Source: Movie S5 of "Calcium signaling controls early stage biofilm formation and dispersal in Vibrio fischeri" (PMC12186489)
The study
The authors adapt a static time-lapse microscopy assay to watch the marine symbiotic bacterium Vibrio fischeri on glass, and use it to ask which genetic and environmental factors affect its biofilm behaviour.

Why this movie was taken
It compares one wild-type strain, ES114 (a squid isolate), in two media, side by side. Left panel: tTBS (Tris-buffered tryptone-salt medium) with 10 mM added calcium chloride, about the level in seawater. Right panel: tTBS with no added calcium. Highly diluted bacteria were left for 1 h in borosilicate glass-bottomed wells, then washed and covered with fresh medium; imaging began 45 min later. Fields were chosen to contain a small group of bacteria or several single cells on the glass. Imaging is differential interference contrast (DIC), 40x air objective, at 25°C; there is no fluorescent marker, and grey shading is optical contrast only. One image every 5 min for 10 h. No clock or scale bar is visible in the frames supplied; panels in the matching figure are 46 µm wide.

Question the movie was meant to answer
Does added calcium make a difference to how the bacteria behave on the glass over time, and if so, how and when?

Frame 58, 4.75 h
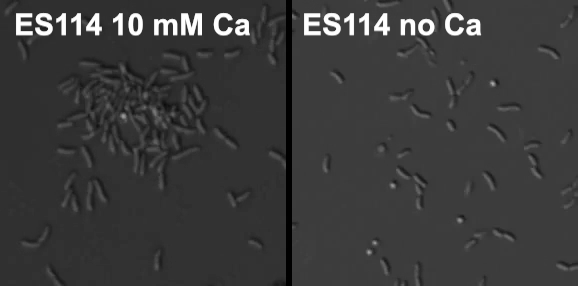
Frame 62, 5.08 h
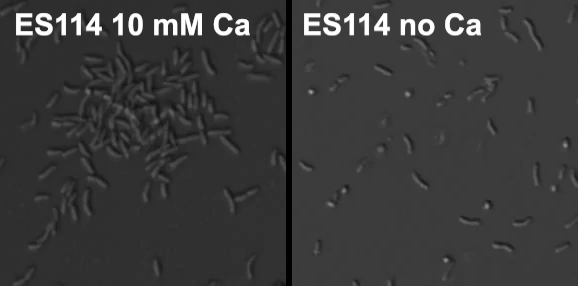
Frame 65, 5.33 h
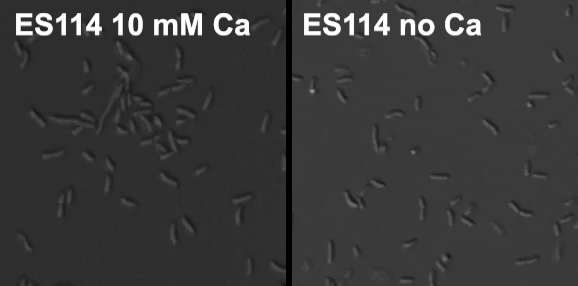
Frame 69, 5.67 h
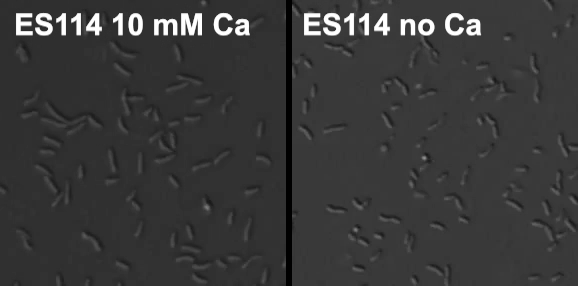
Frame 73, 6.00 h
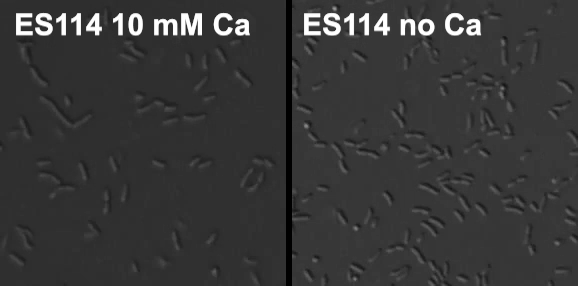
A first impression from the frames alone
Physically separate calcium groups disperse in the same five-minute step. Seen: the colony is still cohesive at 5.08-5.25 h, and by 5.33 h covered area has fallen by nearly 60%. The satellite and upper-edge groups, which differ in size and age and are not fused with the core, thin in the same interval, while several outlying rods keep their places, which argues against bulk washing. Known from the companion movies: wild-type dispersal falls at about 5.0-5.6 h, and strains lacking LapG or all three autoinducers still disperse. Inference: a threshold cue shared through the medium (oxygen, a nutrient, pH or a metabolite) fits better than cluster size, cluster age or local crowding. One field cannot exclude a local disturbance.

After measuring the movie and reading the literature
Neighbouring bacterial clusters come apart nearly together
Separate small clusters of the squid bacterium on one patch of glass lost cells in the same five-minute interval in this movie, and usually within about ten minutes of each other in the paper's other movies, but what tells them to leave was not tested.

Not tested anywhere: the cause. No movie changes the medium late, clamps oxygen or reports cyclic di-GMP. And the strict form of the claim, that separate groups always drop in the same frame, failed when I chose groups automatically (23 of 38 secondary groups; p = 0.13).

In this movie the event is real. Vibrio fischeri builds loose clusters on glass with calcium and leaves them at about five hours. Covered area falls 54% between frames 64 and 65 without change of focus or grey level. All four automatically found groups fall by half or more in that one step. One group is clearly apart, by about 6 um; the satellite lies within 0.6-3 um of the core. The reader's argument against washing is weak: isolated rods mostly left too, with 3 of 10 refound against 7 of 9 in the step before. The low at frame 65 partly recovers as cells resettle.

Across 15 calcium-supplemented panels in six movies, half-loss of secondary groups comes within two frames (10 min) of the main group in 31 of 38 cases, tighter within fields than between them (p < 0.001). Seven of 38 differ by 15-35 min, and the Movie S7 vehicle satellite loses only about a fifth and stays. My earlier hand-drawn comparison looked cleaner because it omitted lagging regions.

So loose shared timing is supported; a medium threshold is not singled out. All cells in a well share the dilution, wash and medium change, so a common internal programme looks the same, even for later-founded groups. The paper's own data lean somewhat that way: in the same final 10 mM calcium, one extra hour of earlier calcium exposure delays dispersal by about 0.6-1 h although biofilms are larger, and higher calcium delays it further. Simple depletion would not predict this, unless calcium shifts the threshold. A local chemical signal also cannot be excluded, since diffusion across 46 um takes seconds.

The paper already reports the phenomenon as rapid, coordinated dispersal, pools 10-25 biofilms in steeply falling curves, shows fields where several clusters vanish, excludes known autoinducers as a requirement, leaves open other secreted molecules, and favours timed loss of cyclic di-GMP. Its macro keeps only the largest object, so core-satellite pairing is the only addition here. Medium-driven dispersal is known in V. cholerae (autoinducers) and P. aeruginosa (starvation). This is a modest refinement; exchanging fresh and spent medium before five hours would separate threshold from clock.

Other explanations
1. Cell-history clock (0.4). For: calcium pre-exposure delays dispersal in identical final medium; authors propose timed lowering of c-di-GMP. Satellite age does not refute it, since later-founded groups have the same culture history. Against: day-to-day spread of about 1 h, though inoculum state could cause it. 
2. Medium threshold (0.35). For: works across groups of different size; known in P. aeruginosa. Against: calcium pre-exposure and dose results above. 
3. Local spread or contact from the large cluster (0.1). For: satellite nearly touches the core; diffusion over a 46 um field takes seconds, so one field cannot tell. Against: pooled curves over several fields drop steeply. 
4. Mechanical disturbance in this field (0.1). For: isolated rods also lost in that step; 5-min interval. Against: panels of one movie fall at different frames (S2: half-fall 61-66), so no single bump to the plate; but panels may come from different wells or days. 
5. Chance agreement of a few groups (0.05 for this movie): 4/4 in one frame. 
6. Imaging artefact: under 0.02. 
LapG, SYP, cellulose, LapV and three autoinducers are not required for dispersal; mutants here include both tight (sypQ 3/3, lapV 3/3 same frame) and loose (triple mutant, 4/6 within 2 frames) fields.

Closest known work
PMC12186489 (source; text and figures opened): same event and same word 'coordinated', pooled over many biofilms. Left as new: only the pairing of main and secondary groups within a field (31/38 half-falls within 10 min). PMC6872173 (opened by passages): many static V. cholerae biofilms imaged together, dispersal driven by accumulating autoinducers; there the cue is quorum sensing, here it is not required. PMC2677461 (opened by passages): P. aeruginosa aggregates and biofilms in batch disperse on carbon, nitrogen or oxygen limitation with falling c-di-GMP; same kind of medium trigger, over hours, other organism. PMC3419228, PMC10617509 (search abstracts only): starvation or respiratory inhibitors and P. aeruginosa dispersal. PMC8546588 (abstract only): calcium and c-di-GMP in V. fischeri biofilms.

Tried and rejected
Focus loss, grey change, splice: rejected. Strict same-frame dispersal as a general rule: rejected (23/38 by largest step, p = 0.13). Measurements against shared timing: autoinducer-null small group lags 3 frames (bottom region lags by 3); S2 triple-mutant groups lag 3-6 frames; S2 wild-type upper-right group half-falls 2 frames after the main one in a check (4 frames after the left group); S6 10 mM small groups fall 6 frames early; one S6 1 h group 7 frames early; S7 vehicle satellite loses only about 21% from its peak and stays. First automatic run crashed and included label text; replaced by a check. Satellite age as a test of a clock: rejected on logic. No-calcium panel: attached cover fell 0.241->0.106 over frames 56-60 with pole-standing cells, then recovered; one field, not used as evidence.

